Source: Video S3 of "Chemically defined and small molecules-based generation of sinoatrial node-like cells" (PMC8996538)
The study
The authors differentiate human pluripotent stem cells into heart muscle cells in a chemically defined medium (CDM3), and test whether small molecules and metabolic selection change the share of sinoatrial node-like (pacemaker-like) cells.

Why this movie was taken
It shows the "PBC purification" group: cells given PD173074 (FGF signalling inhibitor), BMS-189453 (retinoic acid signalling inhibitor) and CHIR99021 (WNT activator) during differentiation, then medium without glucose, then medium without glucose but with lactate, meant to remove non-heart-muscle cells. Other videos show the plain CDM3 group and the PBC group. It appears to be a single-panel transmitted-light view of a living culture with no fluorescent marker; colours are not reporters. The cell line, exact day of filming (other assays of this group are at day 32) and frame interval are not stated for this movie. Scale bar 500 µm. Red Chinese text at top right is a screen-recorder watermark. 412 frames.

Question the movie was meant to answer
What contractile activity, if any, does the culture show, and how is it distributed in space and time?

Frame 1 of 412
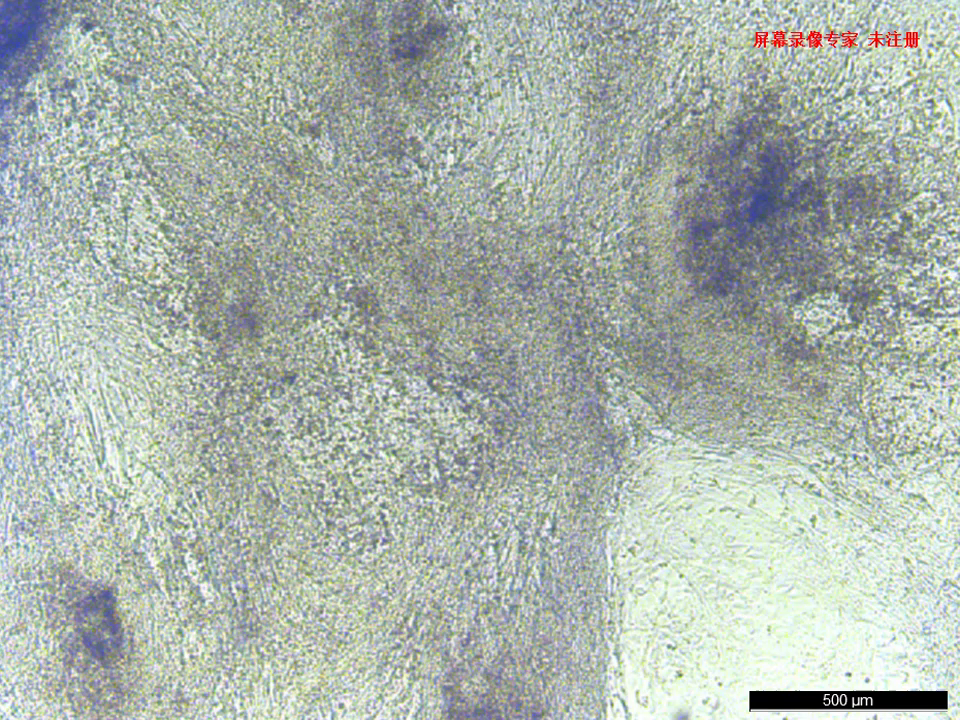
The culture is a continuous sheet of cells differentiated from human pluripotent stem cells, steered toward a pacemaker-like heart fate by blocking FGF and retinoic acid signalling and activating WNT, then starved of glucose and given lactate. Cardiomyocytes can oxidise lactate, whereas many other cell types depend on glucose, so the survivors should be mostly heart muscle, although nothing here labels cell type. In such cells generally, HCN "funny" current and calcium released from the sarcoplasmic reticulum drive spontaneous depolarisation; gap junctions pass each action potential to neighbours, and the calcium transient makes sarcomeres shorten. The movie tests whether this sheet beats, and whether it does so as one coupled tissue or as separate patches.

The cells have piled into dense mounds that block transmitted light, joined by thick sheets and aligned, fibre-like bundles that could carry both current and tension. A sharply bordered, thin area beside the thick sheet holds only a sparse layer of flat, spread cells, probably where tissue detached or retracted, or where non-muscle cells persist; it may limit conduction. A single frame cannot show whether the muscle is relaxed or contracted, so beating, rhythm and pacemaker site remain open.

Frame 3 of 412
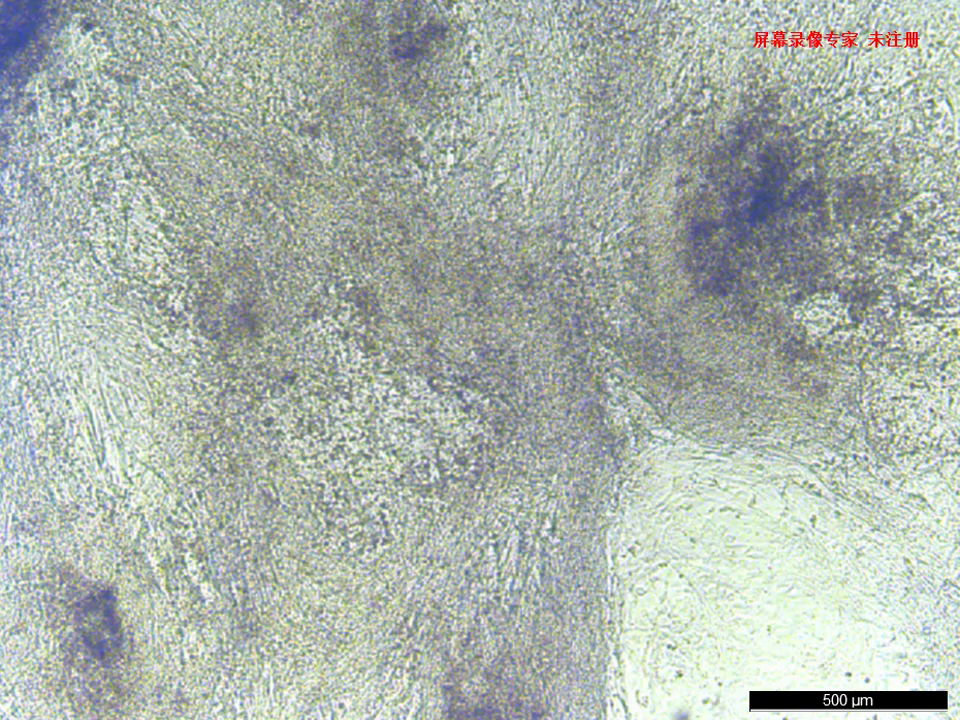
The sheet is finishing the relaxation of a beat that began before filming, so the movie opens in late relaxation and not in a long rest. The smaller mounds and the sheet around them slide back by less than 1 µm between frames 1 and 3 and then stop. The largest mound does not move; it is already slack. Such a recoil is what calcium removal into the sarcoplasmic reticulum and cross-bridge detachment would produce, with stretched matrix and neighbouring cells pulling the tissue back to its resting length.

That the largest mound is at rest while the rest of the sheet is still recoiling suggests the two parts do not relax at the same moment. Whether they also contract at different moments, and whether one drives the other, cannot be told from three frames. The sparse flat cells do not take part. With no known frame interval, the relaxation cannot be given in seconds.

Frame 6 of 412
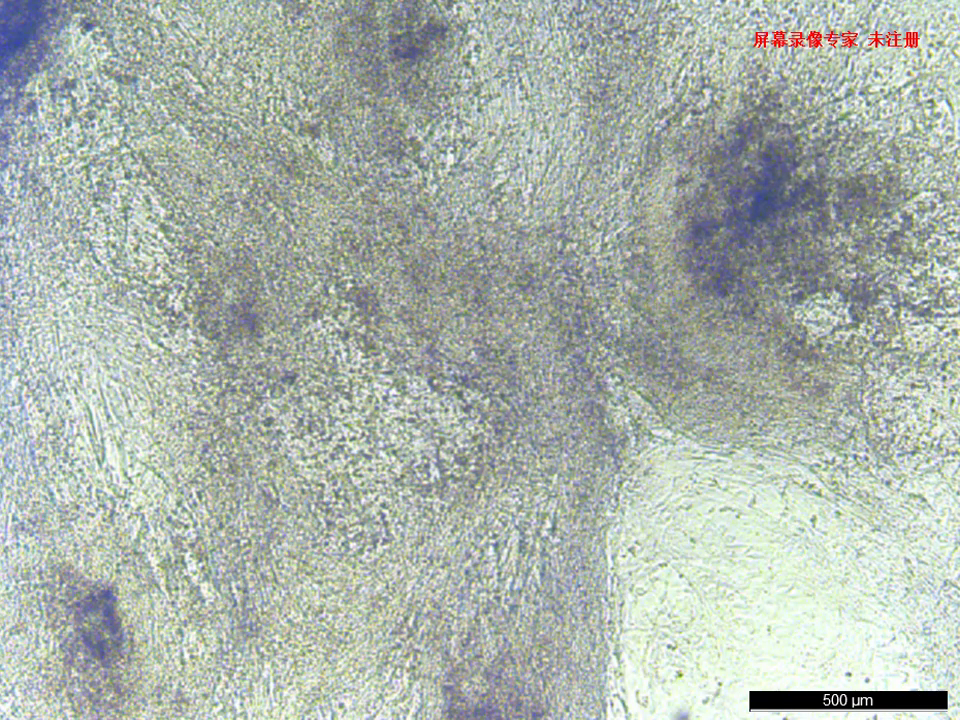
A beat begins in the largest mound. The tissue is slack through frames 4 and 5, and at frame 6 the whole mound jumps by about 2.6 µm toward its outer side, away from the main sheet. The strip between the mound and the thin area moves at the same time and is already at its fullest excursion. A jump completed within one frame after several still frames fits a calcium-triggered twitch, in which an action potential releases calcium, sarcomeres shorten together and the tissue is pulled toward the strongest shortening.

The pull reaches beyond the mound: the aligned bundles beside the thin area are drawn slightly toward it, so force is passed through cell junctions and matrix. The smaller mounds have not moved. They may be activated later or may only be dragged; this frame cannot say which. The sparse flat cells barely move.

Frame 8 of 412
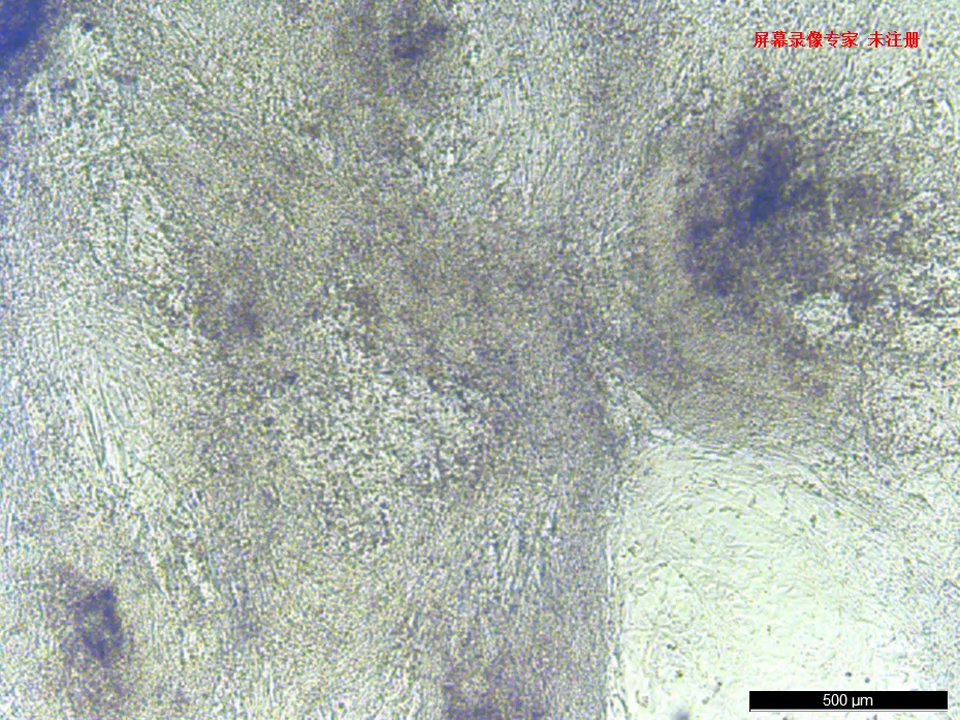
The largest mound reaches peak contraction at frame 7, its core displaced by roughly 4 µm, and begins to relax by frame 8. Tissue on the mound's outer side converges by about 1% while the flank facing the main sheet is stretched by a similar amount. The strongest shortening is therefore on the outer side, and much of the mound's visible movement is a pull toward it. In other hiPSC-cardiomyocyte monolayers on rigid plastic, strongly contracting cells likewise stretch their neighbours (PMC9299844), so movement alone does not mark where the muscle is active.

The bundles next to the thin area are tugged toward the mound by less than 1 µm, which shows mechanical linkage. The smaller mounds remain slack. If the excitation is travelling through the sheet, it has not yet produced shortening there; slow conduction through thin or poorly coupled tissue could cause such a delay.

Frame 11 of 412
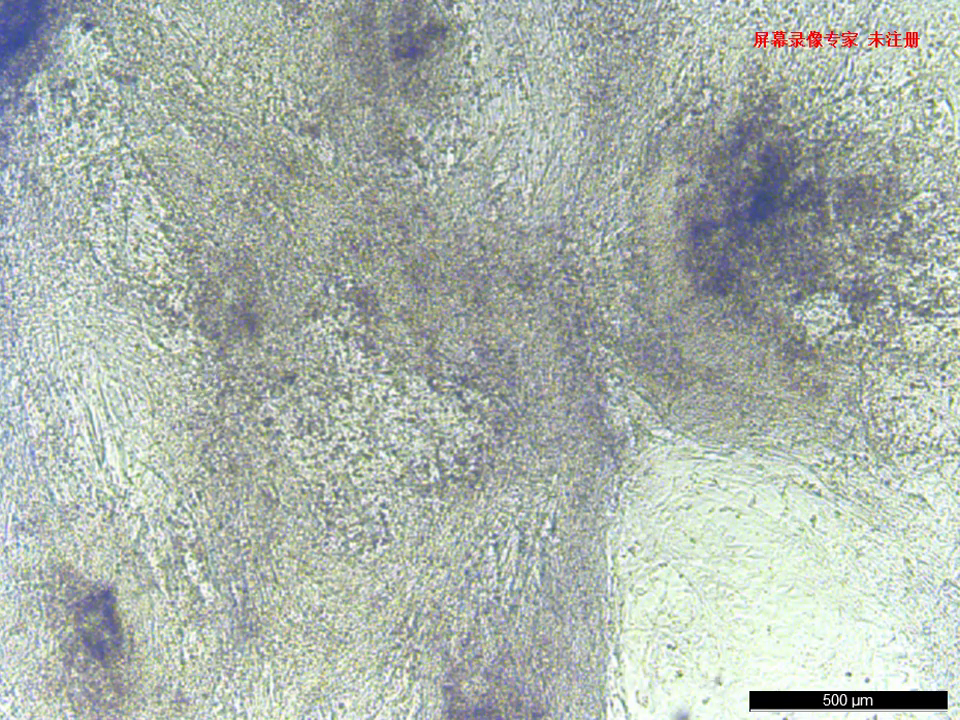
The contraction now appears in the rest of the sheet while the largest mound relaxes. The smaller mounds, the mid-sheet tissue and the bundles beside the thin area shorten abruptly at frame 9, two frames after the mound's peak, and are still recoiling at frame 11. The bundles reverse direction: first stretched toward the largest mound, they now swing the other way by about 2 µm. Passive dragging by the mound cannot explain this, because the mound has nearly returned to rest; the main sheet must be contracting itself.

Tissue converges at several separate foci, including the smaller mound at the sheet's edge and the one near the opposite corner, and the tissue between them is stretched. The likeliest explanation is an action potential that starts in or beyond the largest mound and is delayed on its way through the sheet. Two independent pacemakers that happened to fire in succession remain possible after one beat. The sparse flat cells scarcely move.

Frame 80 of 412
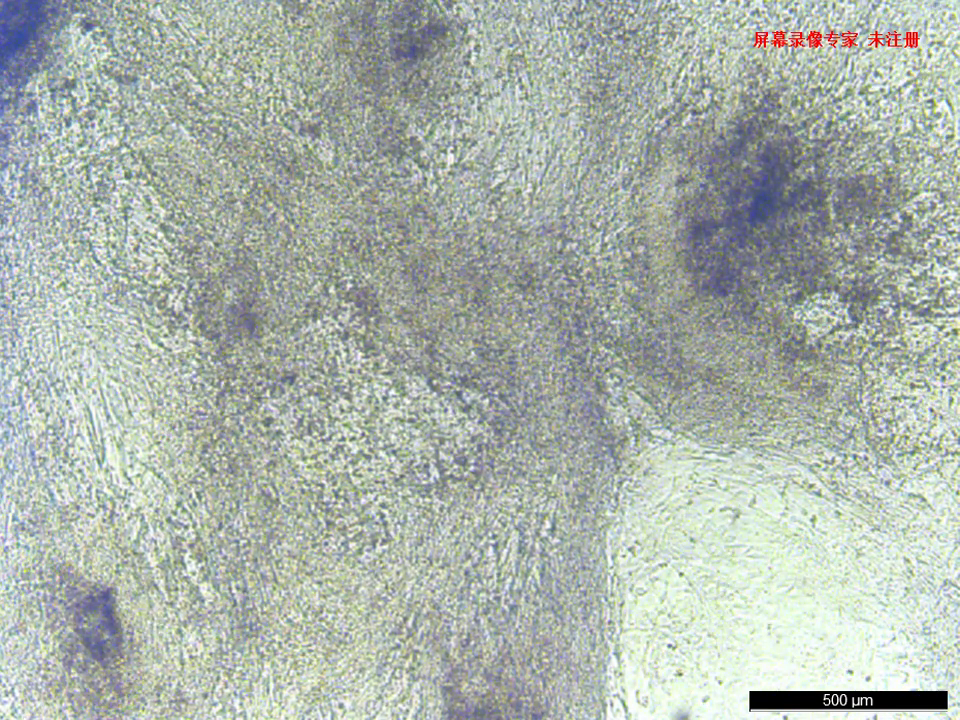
The sheet beats rhythmically in the same two steps. The largest mound peaks seven times between frames 17 and 77, every 10 frames, moving about 3 µm on average across its body. The smaller mounds, mid-sheet tissue and bundles follow every stroke two to three frames later. No beat is skipped on either side and the order never reverses, so frame 80 catches the far part of the sheet contracted while the largest mound has already relaxed.

Two independent pacemakers would be expected to drift apart, so this one-to-one locking argues for coupling, probably through gap junctions. In models of sinoatrial tissue, adequate coupling brings cells with different intrinsic rates to a single rhythm (PMC9750028). The largest mound's side of the sheet leads mechanically, although a source just outside the field could be driving it. A step-like delay between the two parts, with little movement in between, suggests slow or narrow conduction there. The thin area's flat cells stay nearly still.

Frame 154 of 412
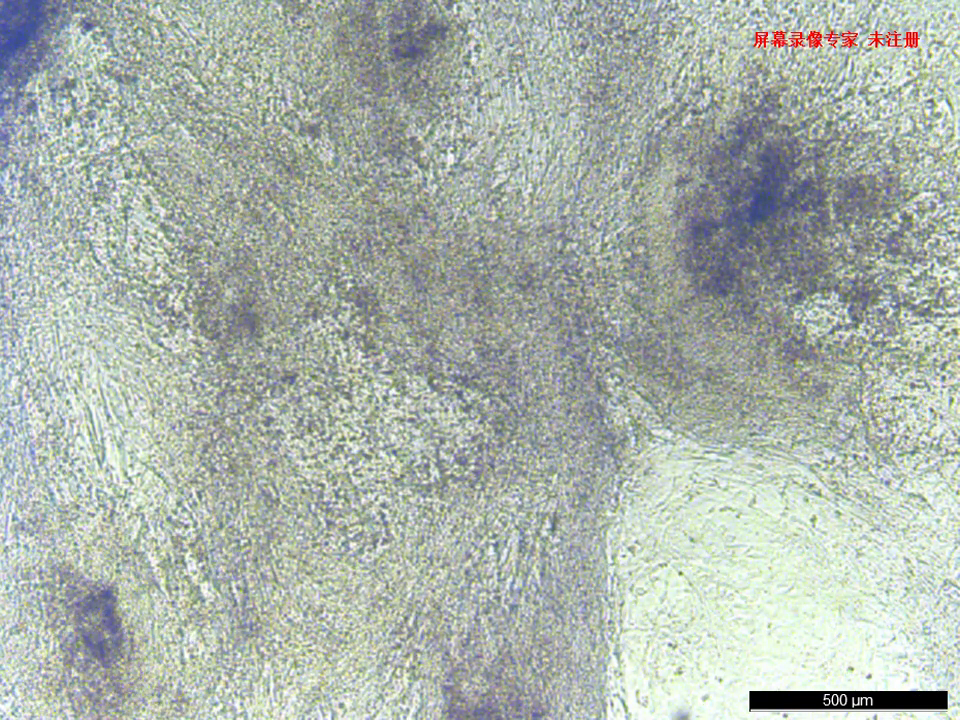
The rhythm continues without a pause: the largest mound contracts seven times between frames 87 and 148, and the rest of the sheet follows each stroke two to three frames later. The intervals are 10 or 11 frames, so automaticity is steady to within about one frame. The mound's stroke stays near 3 µm, and the smaller mound at the far corner moves a little more than in the previous stretch, about 2.2 µm.

Between strokes both parts return to the same resting positions, so relaxation is complete at this rate and there is no sign of fusing twitches or contracture. The delay between the two parts is as constant as the rate. A stable pathway with fixed conduction time would give this, whereas mere coincidence of separate pacemakers would not. Each stroke still begins with the bundles being drawn toward the largest mound before they contract the other way, so mechanical pull and active shortening alternate in the same tissue.

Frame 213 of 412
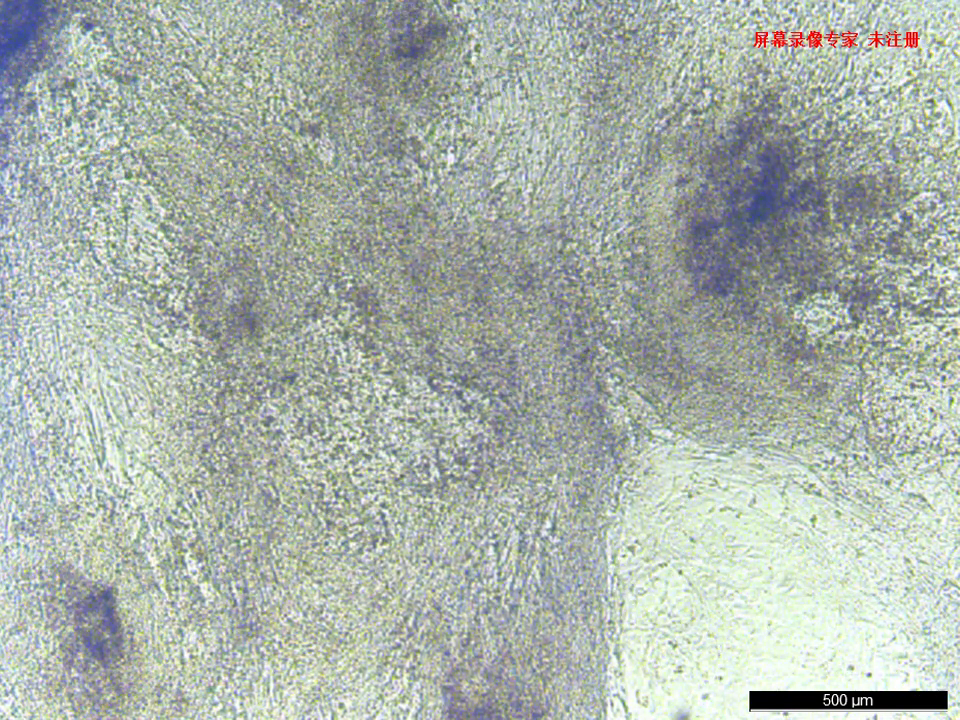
The sheet beats six more times, with the largest mound peaking at frames 158, 169, 179, 189, 199 and 209 and the far part following each time. The last of these can be followed through its whole course: the mound is contracted at 209 and 210, relaxes over 211, and is slack by 212, just as the smaller mounds and mid-sheet tissue reach their peak. By frame 213 the far part is relaxing too.

Every stroke is shared across the sheet, but in sequence and not all at once. The lag is two to three frames in a cycle of about ten, so the far tissue contracts after the mound has begun to relax and stretches back the border beside it. Such dyssynchrony would waste some force on stretching neighbouring tissue. It is consistent with several contracting clusters joined by slow pathways, though action potential timing is not reported here. The corner mound is an exception and shows no resolvable stroke.

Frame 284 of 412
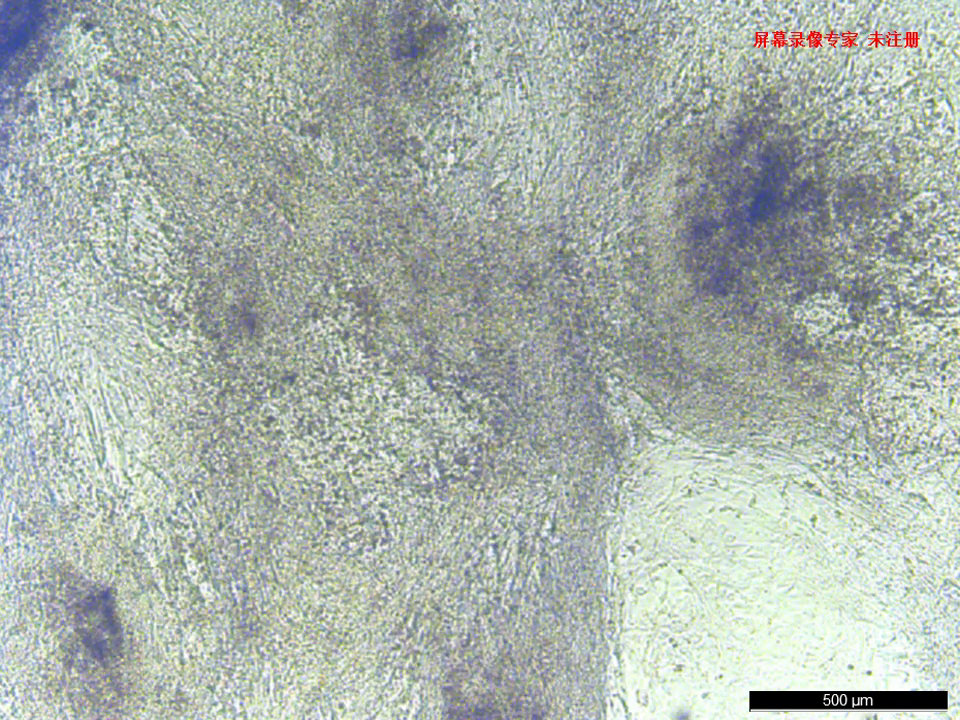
The sheet keeps its rhythm, with seven more beats of the largest mound between frames 220 and 281. The mound is slack through 279, contracts over 280 to 282 and relaxes. At frame 284 the smaller mounds and the tissue between them are at or near peak contraction while the largest mound is slack again.

The mound's stroke averages about 2.8 µm, slightly smaller than at the start, and the far part's strokes show no matching loss. A small focus change or a little fatigue could explain the decline; the data do not separate these. The intervals remain 10 or 11 frames and the order of contraction is unchanged, so whichever cells set the pace have not been overtaken by another site. Fixed one-to-one following through many cycles also means the link between the two parts recovers in time for each beat, without block.

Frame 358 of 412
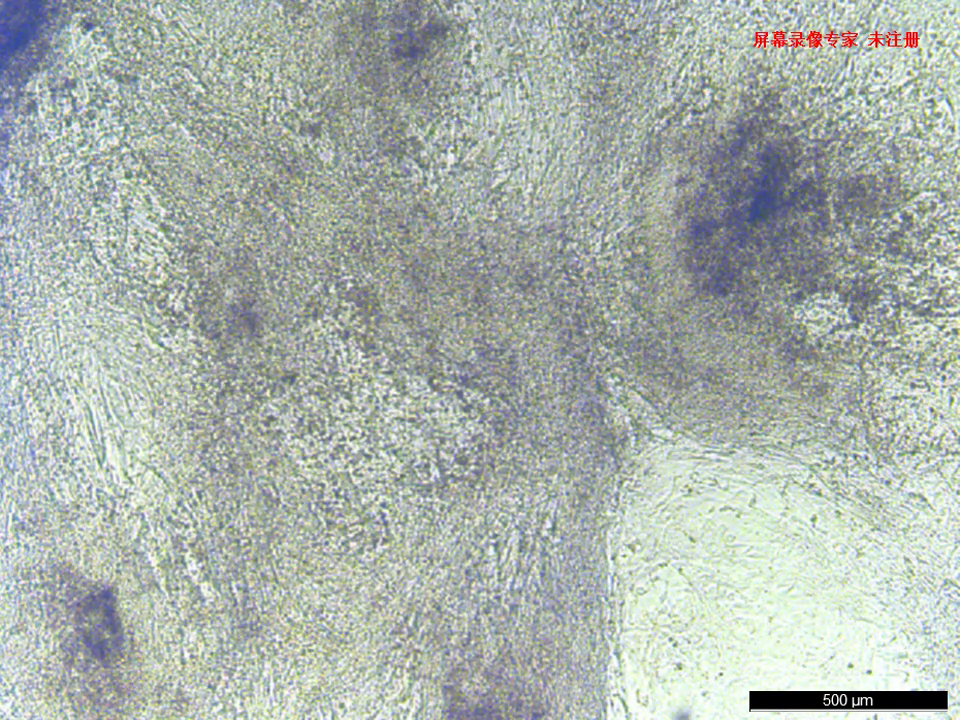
The sheet beats seven more times, the largest mound peaking between frames 292 and 354 with the rest of the sheet following each stroke. The intervals average 10.3 frames, a few per cent longer than the 10.0 seen early on. This is a slight slowing if frames were recorded evenly, which is not known. In a beating heart culture, cooling or a drift in pacemaker current could do this; nothing here identifies a cause.

The strength of the stroke varies locally. At frame 356 the bundles beside the thin area move only about half as far as usual, although the mound's stroke at 354 is ordinary and the smaller mounds still respond. Excitation therefore probably arrived, with a different balance of forces or weaker local shortening that time. By frame 358 the mound is slack and the far part is relaxing. The sparse flat cells remain nearly still, so they do not visibly contract with the muscle.

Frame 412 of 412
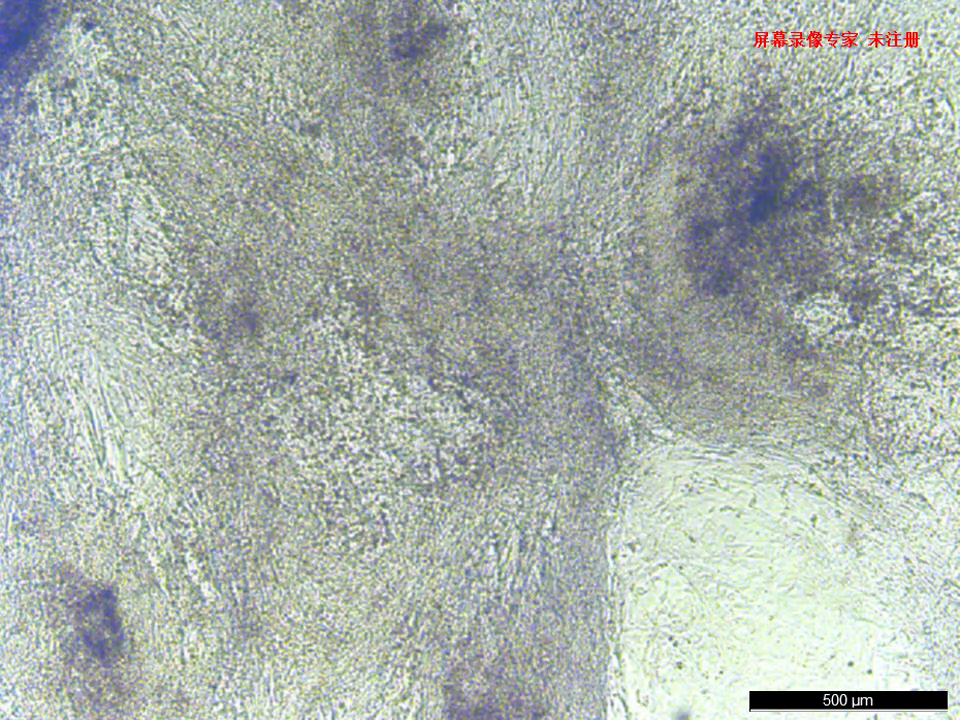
The sheet is still beating as the movie ends. The largest mound contracts five more times, at frames 364, 375, 385, 395 and 406, and the rest of the sheet follows each stroke. In the last cycle the mound is slack to frame 404, peaks at 406 and relaxes by 409, while the smaller mounds peak at 408 to 409 and are back at rest by 412.

Across the movie the mound makes 40 strokes and the far part answers each one after two to three frames. This is regular spontaneous activity locked between separate contracting regions, as expected if pacemaker cells on one side drive coupled muscle on the other. The mound's stroke is now about 2.6 µm against 3.0 µm early on, and the interval is slightly longer, yet resting positions are preserved, so there is no contracture or visible detachment. Beating shows that working cardiomyocytes survived selection. It does not show that the leading cells are sinoatrial-like; that needs markers or voltage recording.

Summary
Pacemaker-like heart cells generally depolarise spontaneously through HCN current and rhythmic calcium release. Gap junctions spread the action potential, and calcium makes sarcomeres shorten. Inhibiting FGF and retinoic acid signalling while activating WNT was meant to favour this fate, and lactate without glucose to spare cardiomyocytes, but nothing here labels either outcome.

The culture is a thick sheet with dense mounds and aligned bundles, next to a thin area of sparse, flat cells. It beats throughout. The strokes are only about 1–4 µm, easy to miss at this magnification, but they repeat every 10 to 11 frames. The largest mound's side moves first, pulled toward its outer side; the smaller mounds, mid-sheet tissue and bundles contract two to three frames later, as the largest mound relaxes. The order holds in all 40 beats, from frame 7 to frame 406. Between beats the tissue returns to the same resting positions, so there is no contracture or detachment. The corner mound crossed by the kymograph shows no resolvable stroke, and the sparse cells barely move, so those places do not represent the rest.

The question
The culture shows regular, spontaneous contraction, shared across the sheet but in sequence. The interval averages 10.2 frames and lengthens slightly, from 10.0 early to about 10.3–10.5 late; without a frame interval it cannot be given in beats per minute. The largest mound's core moves about 4 µm, the smaller mounds and bundles about 2 µm and mid-sheet tissue about 1 µm. The mound's average stroke falls from about 3.0 to 2.6 µm.

Contraction converges on several foci: the outer side of the largest mound, the smaller mounds and small patches in the sheet. The two parts stay locked one-to-one with a near-constant lag, which argues for electrical coupling with a delay, not independent pacemakers. The earliest movement is in the strip between the largest mound and the thin area, near the field's edge, so the pacemaker may lie there or just outside. Movement is an indirect guide: in other hiPSC-cardiomyocyte sheets, contraction began at several sites although excitation spread from one region (PMC7511828), and on rigid plastic strong cells stretch weaker ones (PMC9299844). Pacemaker identity remains unknown, and this movie alone cannot compare treatment groups.

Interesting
1. Flat, spread cells remain in the thin area and scarcely move with the beat. Non-muscle cells may have survived selection, or cells may have crept in after the sheet tore or retracted. The cells are clearly there; their identity is a guess. Staining for troponin T and vimentin, with imaging before and after lactate selection, would help separate these.

2. The main sheet follows the largest mound after a fixed delay of two to three frames in a ten-frame cycle. Slow conduction through a narrow or poorly coupled path would do this, as would a third source outside the field driving both parts at different distances. The delay is clear, its cause is not. Optical mapping, connexin 43 staining and a cut between the two parts would test this: if the mound drives the sheet, the cut should abolish the locking.

3. The bundles beside the thin area are first pulled toward the largest mound, then swing the other way when the main sheet contracts. They could be muscle that is stretched before it shortens, or fibroblasts and matrix tugged from each end in turn. The reversal is clear, composition unknown. Alpha-actinin and collagen staining with calcium imaging, and blebbistatin applied locally, would separate active shortening from passive pull.

